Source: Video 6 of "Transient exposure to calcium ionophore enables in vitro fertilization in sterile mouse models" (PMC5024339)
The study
The authors take sperm from the cauda epididymis of mice lacking one of several genes linked to sperm capacitation, expose them briefly to the calcium ionophore A23187, wash it out, and test motility, hyperactivation (high-amplitude thrashing with short distance of travel) and fertilization in vitro.

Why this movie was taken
It shows the ionophore-treated sample of Adcy10 knockout sperm, which lack soluble adenylyl cyclase, the major source of cAMP in sperm; a separate movie shows the untreated sample. By the general protocol, sperm get 20 µM A23187 for 10 min, two washes by centrifugation, then 1 h 20 min in capacitating medium; the exact time of filming is not stated for this movie. Single panel, greyscale transmitted light, no fluorescent marker. Sperm are in a 100 µm deep chamber at 37 °C, filmed with a 20x objective. The methods give recordings of 15 s; no clock or scale bar is visible in the frames supplied.

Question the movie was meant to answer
How do Adcy10 knockout sperm move, if at all, after a short exposure to A23187?

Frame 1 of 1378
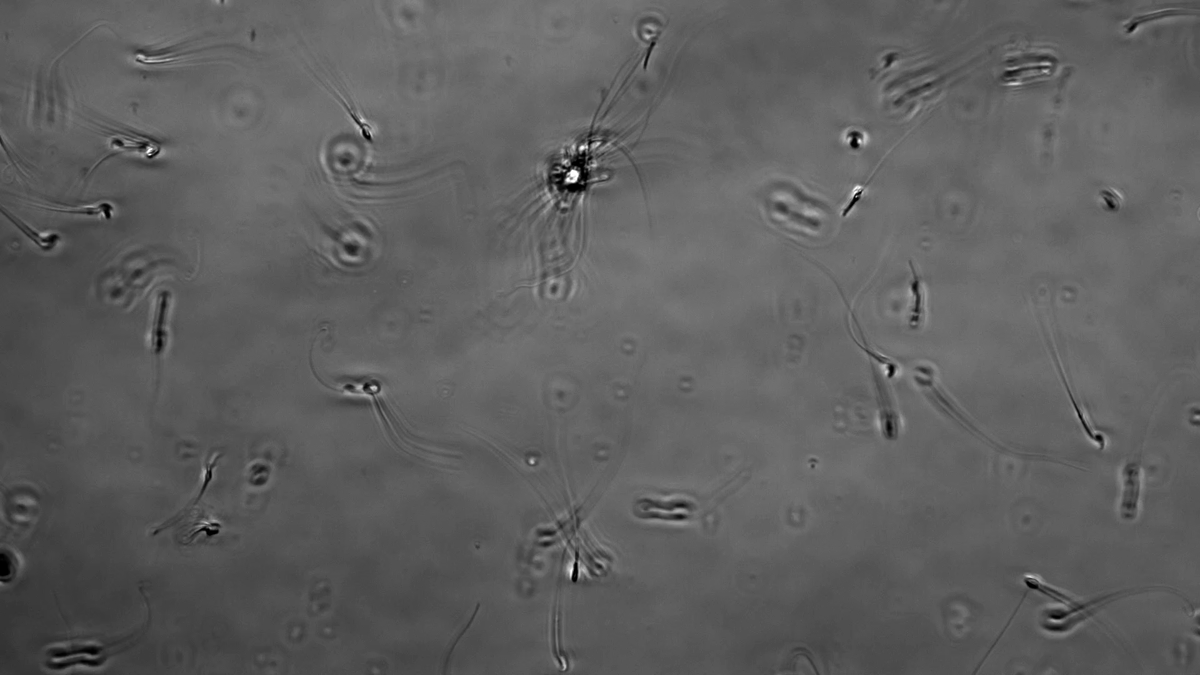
These are mouse sperm, each a cell with a compact hooked head, a mitochondria-packed midpiece and a long flagellum in which dynein motors slide microtubules to make the tail bend. Normally, bicarbonate switches on soluble adenylyl cyclase, whose cAMP activates PKA; this raises the beat frequency and starts capacitation. Calcium entering through CatSper channels in the principal piece then favours the deep, asymmetric bends of hyperactivation. Sperm lacking Adcy10 have lost the first step, and in other work they barely move or only twitch. A23187 carries calcium across the membrane, bypassing the channels. In wild-type sperm, this overload stops the flagellum, and beating returns once the ionophore is washed out. The test is whether such a calcium pulse can make up for missing cAMP.

Here, the sperm are scattered through the chamber depth, many out of focus, with no common heading. Several flagella are nearly straight or gently arched, while a few curve more strongly. One group is bundled by the heads around a dense clump with tails radiating outward, probably agglutinated or stuck to debris. The cells look largely intact, but a bent tail could be mid-beat or simply at rest, and parallel tail outlines may be defocus fringes, so one frame cannot show whether motility has been restored.

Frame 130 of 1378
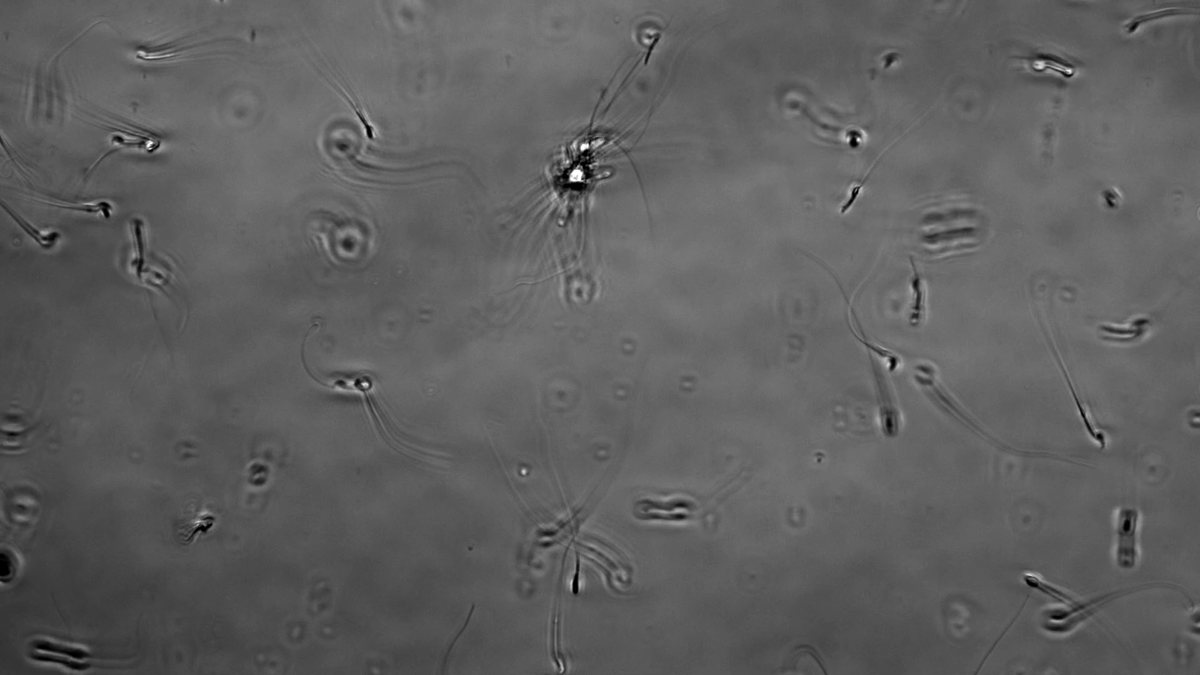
Some of these *Adcy10*-null sperm are swimming, so their axonemes can generate propulsive waves without soluble adenylyl cyclase. One cell crosses the right half of the field by nearly a sperm length. Another enters from the right edge, and others on the left travel in different directions, one of them slowly with its head and midpiece held almost straight. Because they diverge past stationary neighbours, flow cannot explain this.

The response is mixed. Many cells hold position with almost unchanged tails, and others move without getting far: one near the upper right keeps reorienting, and one above left of centre, seen head-on, sweeps its tail to different sides of a fixed head, as a sperm pressed or stuck against the chamber surface would.

In the paper's film of untreated *Adcy10*-null sperm, lasting the same number of frames, cells only twitch and shift in place, none by more than about a sixth of a sperm length. The ionophore treatment is therefore the likely difference, although this compares single fields. In wild-type sperm, a washed-out A23187 pulse can support hyperactivation even with PKA inhibited. Residual calcium is probably acting on the axoneme downstream of cAMP here, perhaps through calmodulin.

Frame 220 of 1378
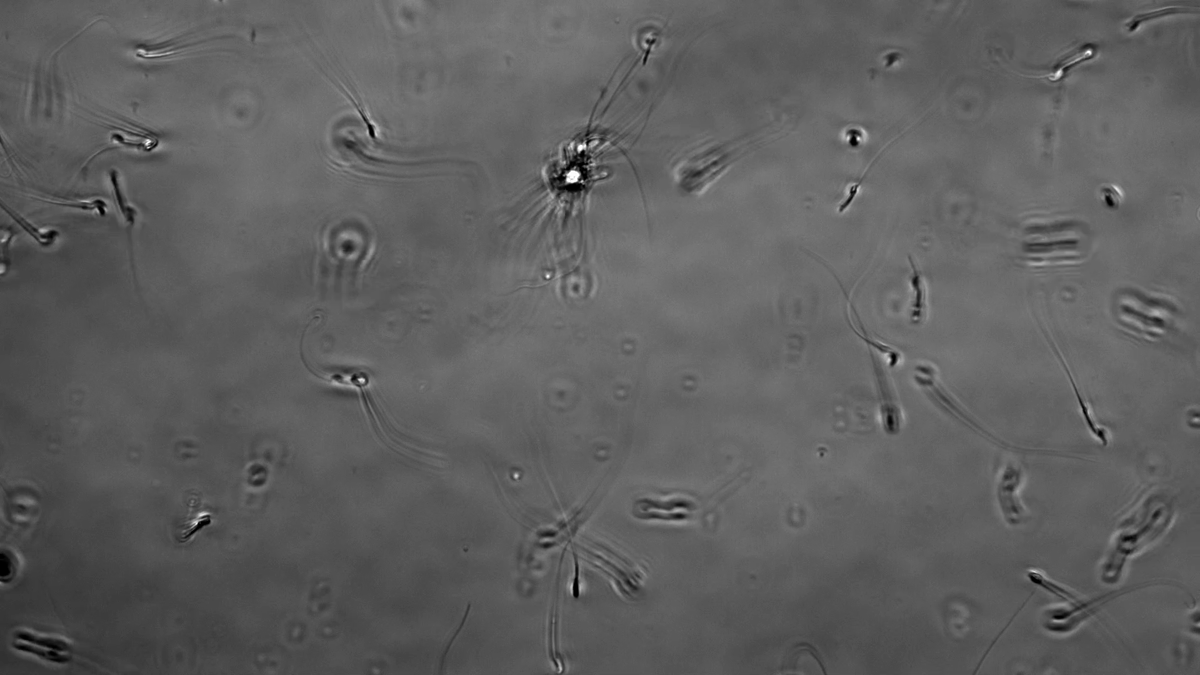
Motile *Adcy10*-null sperm are now showing deep bending as well as propulsion. The clearest cell, right of centre, swings its head and midpiece through nearly a right angle between successive views, yet moves about one sperm length toward the lower field. If the recording lasts 15 s, this takes about a second, so it is real swimming rather than a twitch. Such yawing suggests high-amplitude, hyperactivation-like bends, although rolling would add to it and this cell still makes net progress.

Other swimmers differ. One above it advances more evenly rightward by about half a length, another heads toward the clump, and two enter from the right. The cell near the upper right has stopped turning and now creeps forward slowly with its tail trailing, so it is not firmly tethered. Many neighbours barely move.

Wide bends without soluble adenylyl cyclase would fit calcium acting directly on the axoneme, perhaps by biasing dynein activity. Why some cells stay still is unclear: uneven calcium recovery, adhesion or death are possible.

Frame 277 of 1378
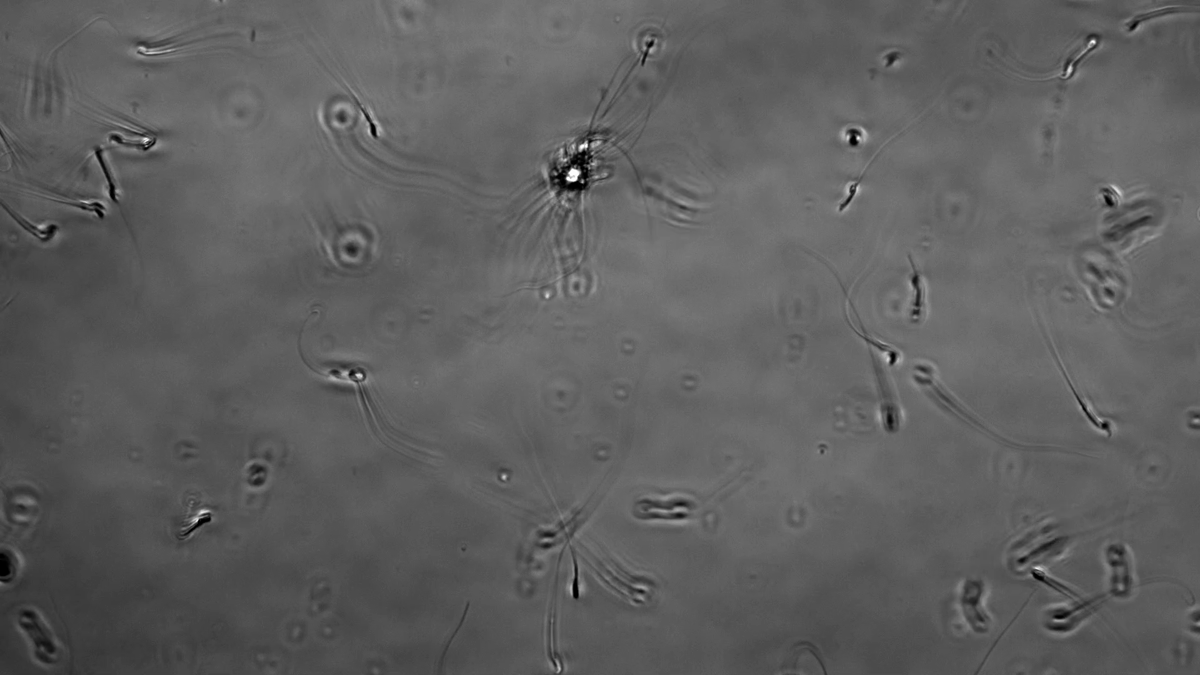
Several *Adcy10*-null swimmers now pair wide bends with limited net travel, closer to hyperactivation than the earlier progressive cells. The one beside the clump swings its head and midpiece repeatedly through large angles but advances only a fraction of a sperm length. In the lower right, the clearest swimmer folds to one side and then the other while still travelling more than half a length downward. Its neighbour there yaws with little travel while the cell that overlapped it swims off leftward.

If the recording lasts 15 s, this interval is about 0.6 s, and the lower-right swimmer completes one left-right cycle in about a third of a second, changing smoothly throughout, so the slow beat is real. The cell beside the clump swings somewhat faster, about four to five times a second. In other work, mouse sperm beat near 8.7 Hz after bicarbonate, almost twice the rate without it, and a hyperactivated cell beat at 3.7 Hz (PMC4354980). A slow, deep beat here could thus mean hyperactivation, or simply missing cAMP drive. Repeated reversal needs dynein activity to keep switching across the axoneme, and therefore ATP. Many neighbours stay almost motionless, so the response remains mixed.

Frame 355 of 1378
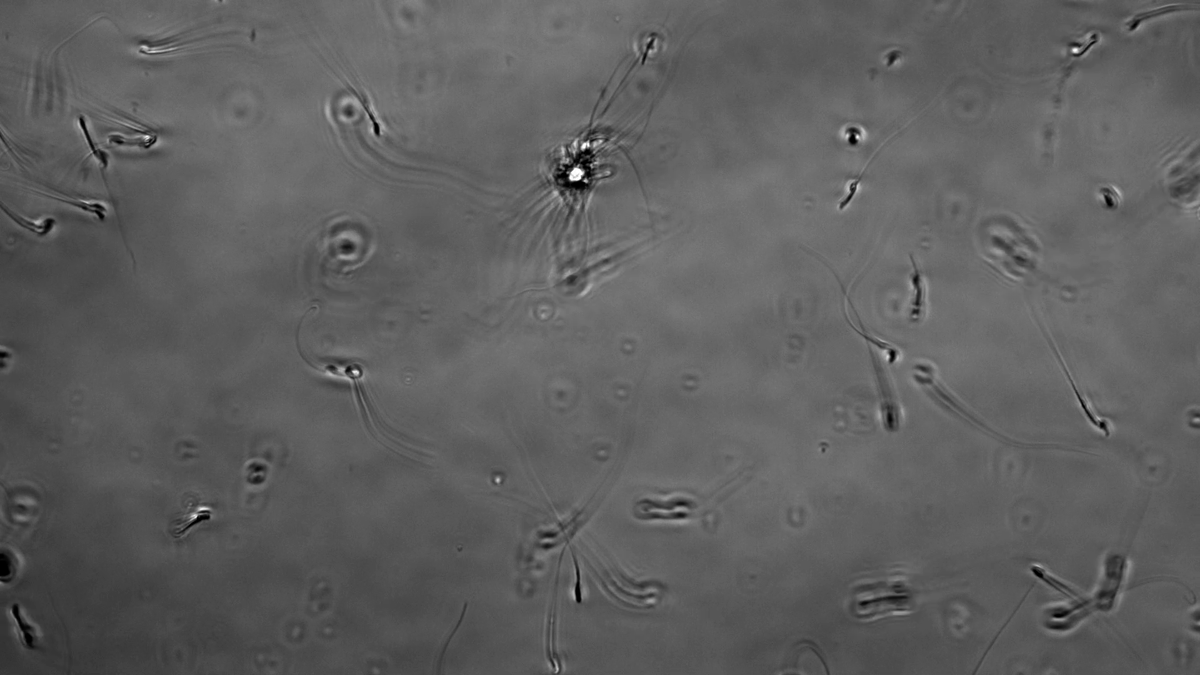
Wide bending in the motile *Adcy10*-null sperm is now converting into sustained travel. The cell beside the clump keeps swinging its head and midpiece through large angles but has advanced about half a sperm length below it, so it was less stationary than it first seemed. At the lower right, one swimmer leaves through the lower edge while the cell heading left covers most of a sperm length. On the right, two others separate in opposite directions, the leftward one flipping between oblique and near-horizontal as it goes.

Such motion needs continuing ATP supply and bends travelling along the flagellum; repeated yaw without a propagating wave would give little progress. These cells look intermediate between progressive and hyperactivated. Calcium may have raised bend amplitude without strong asymmetry, or each cell may roll once per beat, which in other mouse sperm lets even a one-sided beat carry the cell along a straight average path (PMC4354980).

The lower-right neighbour yaws mostly in place but has crept about two-fifths of a length since the recording began, so it is a weak swimmer rather than a tethered cell. Most others remain still.

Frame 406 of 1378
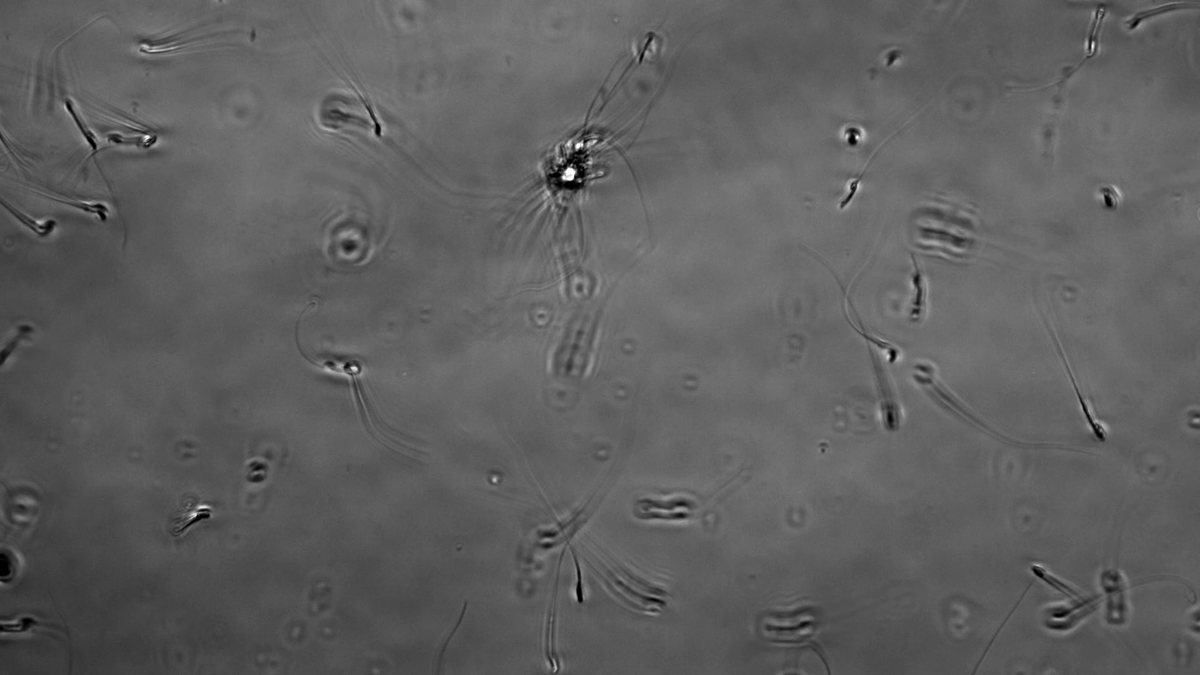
Flagellar activity in the *Adcy10*-null sperm now ranges from vigorous swimming to slow bending. The cell below the clump still swings its head through large angles while advancing just over a third of a sperm length. The leftward swimmer near the lower edge covers about half a length and the other, on the right, about a third. The latter's fringes broaden, so it is probably also changing depth, and flat-plane travel would understate its swimming.

Above left of centre, one sperm with an arched tail gradually straightens while its end-on head tips sideways, with little net travel. Its arch lasts about 0.3 s, if the recording lasts 15 s, before it relaxes and changes smoothly on the way, so this is a genuinely slow beat. cAMP and PKA normally raise beat frequency; perhaps calcium permits bending here while dynein activation stays uneven between cells. Loose attachment or incomplete recovery could also explain it. The upper-right cell, its tail sharply bent, has crept toward the upper edge, and many neighbours hold still.

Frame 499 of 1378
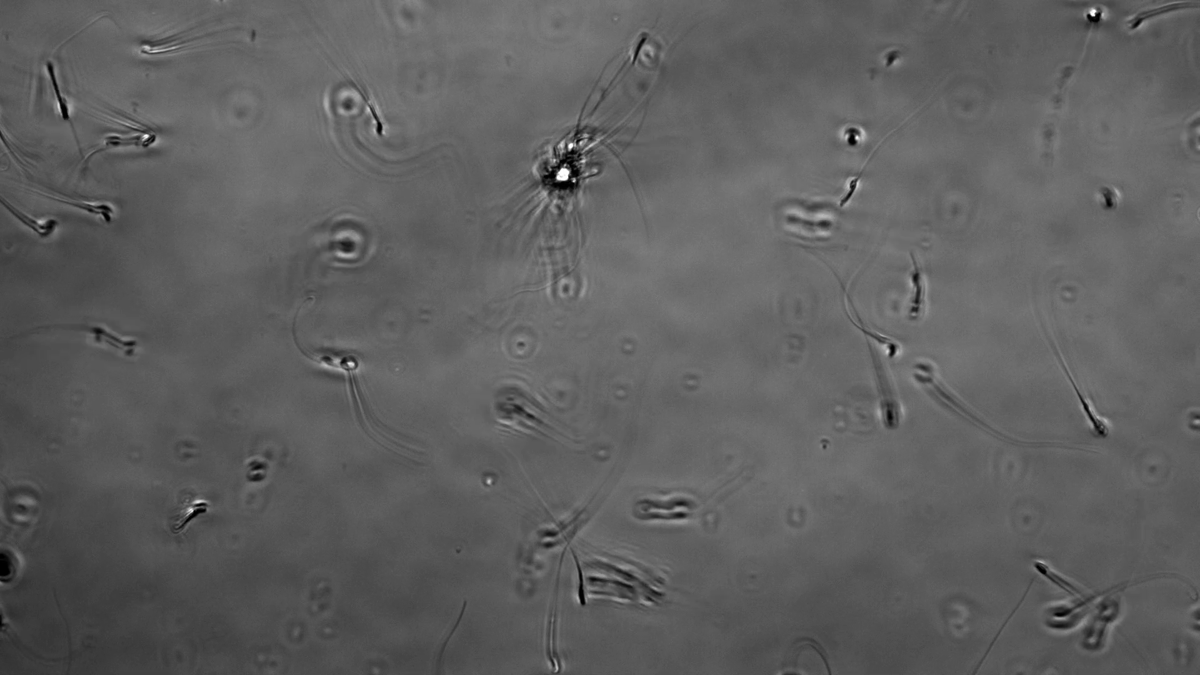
The motile *Adcy10*-null sperm keep driving themselves forward while their headings swing widely. The leftward swimmer on the right covers about two-thirds of a sperm length, and the one near the lower edge covers slightly more before overlapping a stationary tail. If the recording lasts 15 s, that takes about a second. Another sperm comes in from the left edge, its head and midpiece swinging steeply as it advances about half a length. The swimmer below the clump turns from downward to leftward, as uneven bending or rolling could cause.

Above left of centre, the slow-beating cell's flagellum curves, partly straightens and curves deeply again, with an opposite bend farther along. Its bends recur roughly every third of a second, which indicates ATP-driven dynein activity at a low beat rate rather than passive relaxation. Its head has shifted only about a third of a length since the start, so weak propulsion or a loose attachment limits its travel; lack of progress does not always mean a failed motor. Many other cells remain still, so recovery is still partial.

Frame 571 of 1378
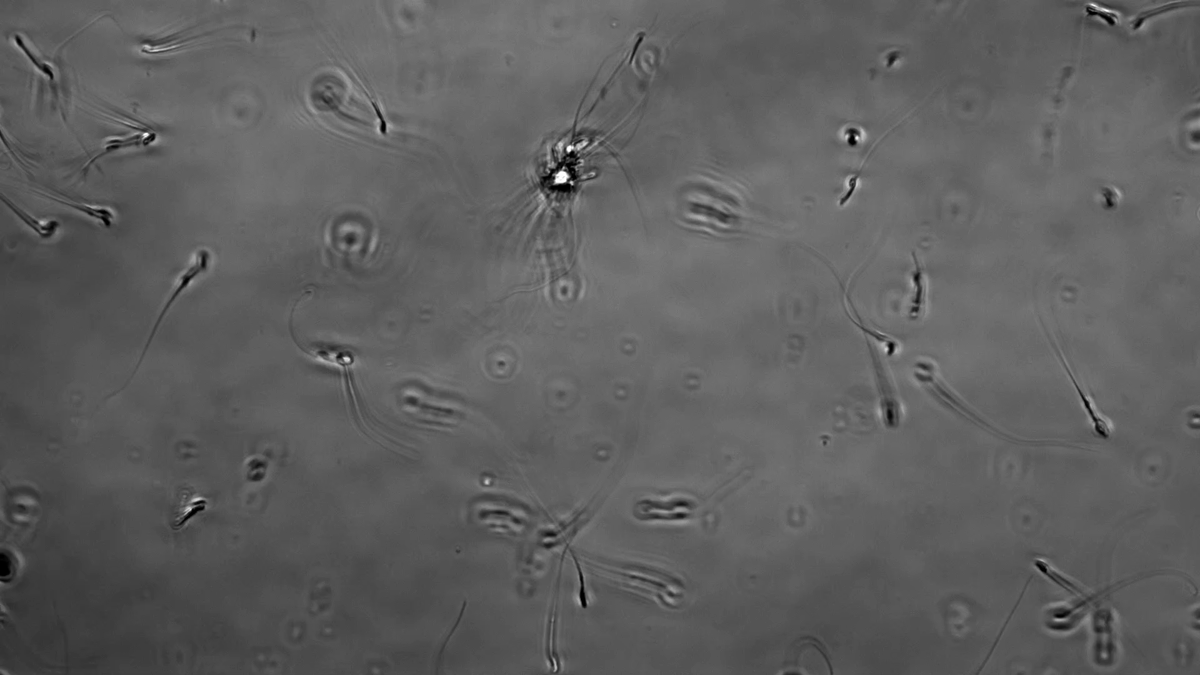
The motile *Adcy10*-null sperm keep covering ground, and one now makes a clear change of course. The cell that entered from the left swims rightward with its head and midpiece swinging, then turns toward the upper field, covering about two-thirds of a sperm length. Its flagellum ends almost straight, so strong bending comes and goes. A spell of asymmetric beating, perhaps from fluctuating calcium, could turn it; rolling or a nearby surface could too.

The swimmer below the clump still yaws widely while moving leftward, and the one on the right advances about half a length. The lower-edge swimmer slides free of the stationary tail it overlapped. If the recording lasts 15 s and these sperm have the usual mouse length of about 120 µm, net speeds are roughly 70–100 µm/s, well beyond twitching.

The slow-beating cell left of the clump bends its midpiece deeply one way and then the other, about every third of a second, confirming active dynein. Below it, the head-on sperm still sweeps its tail around a fixed head. Many neighbours remain still.

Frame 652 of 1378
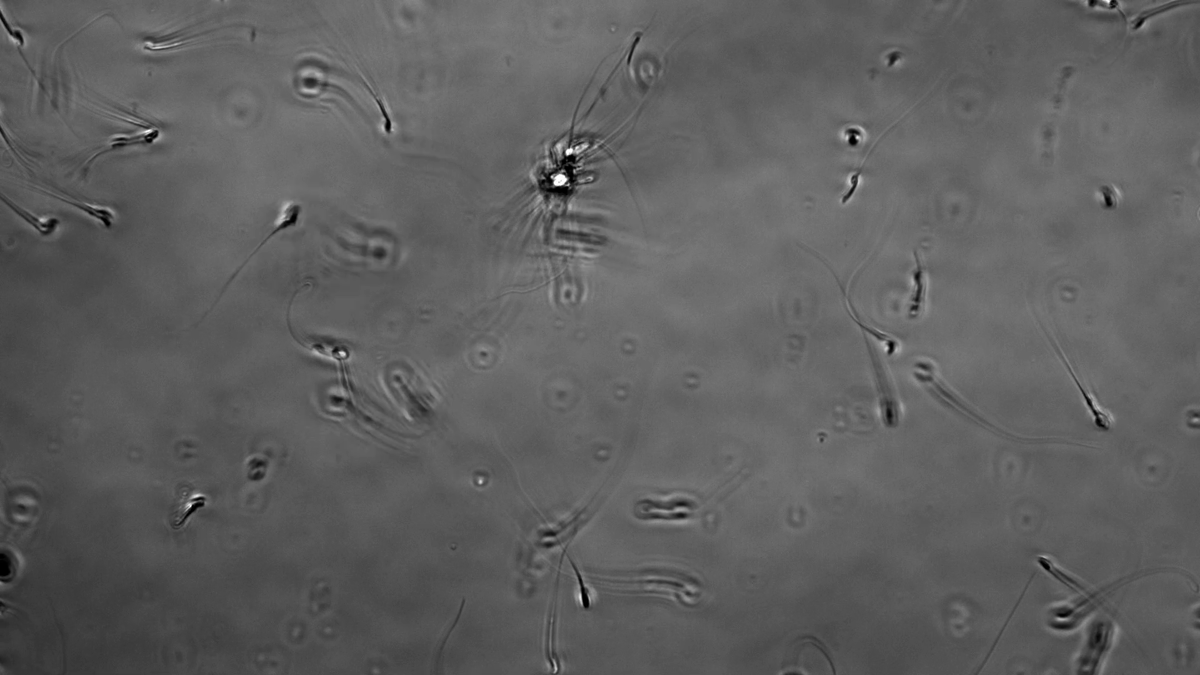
The motile *Adcy10*-null sperm are still generating propulsive waves, with no sign of running down. The swimmer that entered from the left advances a little over half a sperm length up and rightward, its head and midpiece alternating between near-horizontal and steeply upward, so its change of course has held. The leftward swimmer from the right reaches the clump's outer tails. The cell below the clump and the one from near the lower edge, which covers about three-quarters of a length, converge beside a stationary sperm's tail. Different defocus suggests different depths, so this need not be contact.

A sperm that until now beat head-on in one place, below the slow-beating cell, tips its midpiece into the plane and begins to swing sideways. Its head was probably pressed or stuck against the chamber surface, so its flagellum was working all along.

At the upper left, another sperm reaches the field edge after moving steadily about 1.7 sperm lengths since the start, its front end nearly straight. At roughly 30 µm/s, it swims at under half the pace of the fast cells. Swimming here is therefore graded rather than all or none. Many others remain still.

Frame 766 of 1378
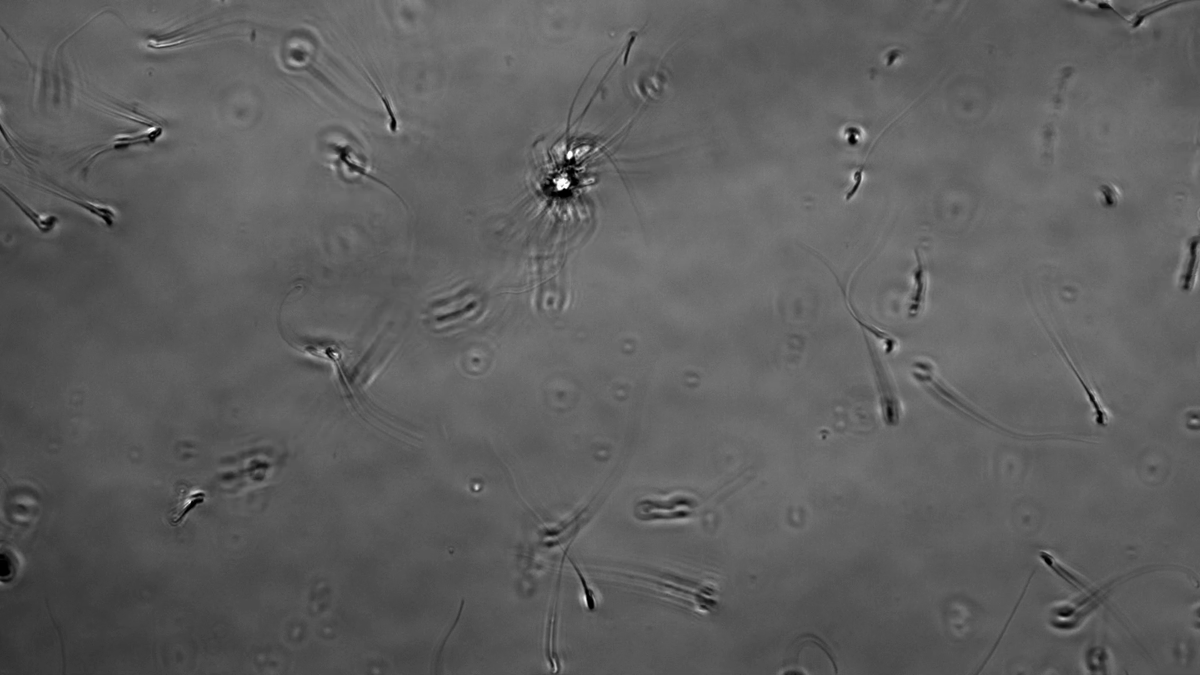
One motile *Adcy10*-null sperm now shows the clearest hyperactivation-like bending so far. The cell that entered from the left first advances toward the upper field, then bends so deeply that its head folds over and it makes little further progress. Its tail, which trailed down and left, ends down and right. Calcium probably enhanced its bending, turning propulsion into reorientation. A passing swimmer overlaps it at the end, but the folding began earlier and that swimmer lies out of focus at another depth, so a nudge is unlikely to be the cause.

Other cells still convert their beat into travel. That passing swimmer covers about a sperm length from the meeting point described earlier, while its partner heads down and left. The cell at the clump slips past the outer tails by about two-thirds of a length, so it was not captured.

The formerly head-on sperm is now free: it moves over half a length downward. An apparently held cell can thus become a swimmer, which points to attachment rather than a silent motor. The slow-beating cell left of the clump keeps bending, and many others stay still. Motility without soluble adenylyl cyclase is sustained here, but not shared by all cells.

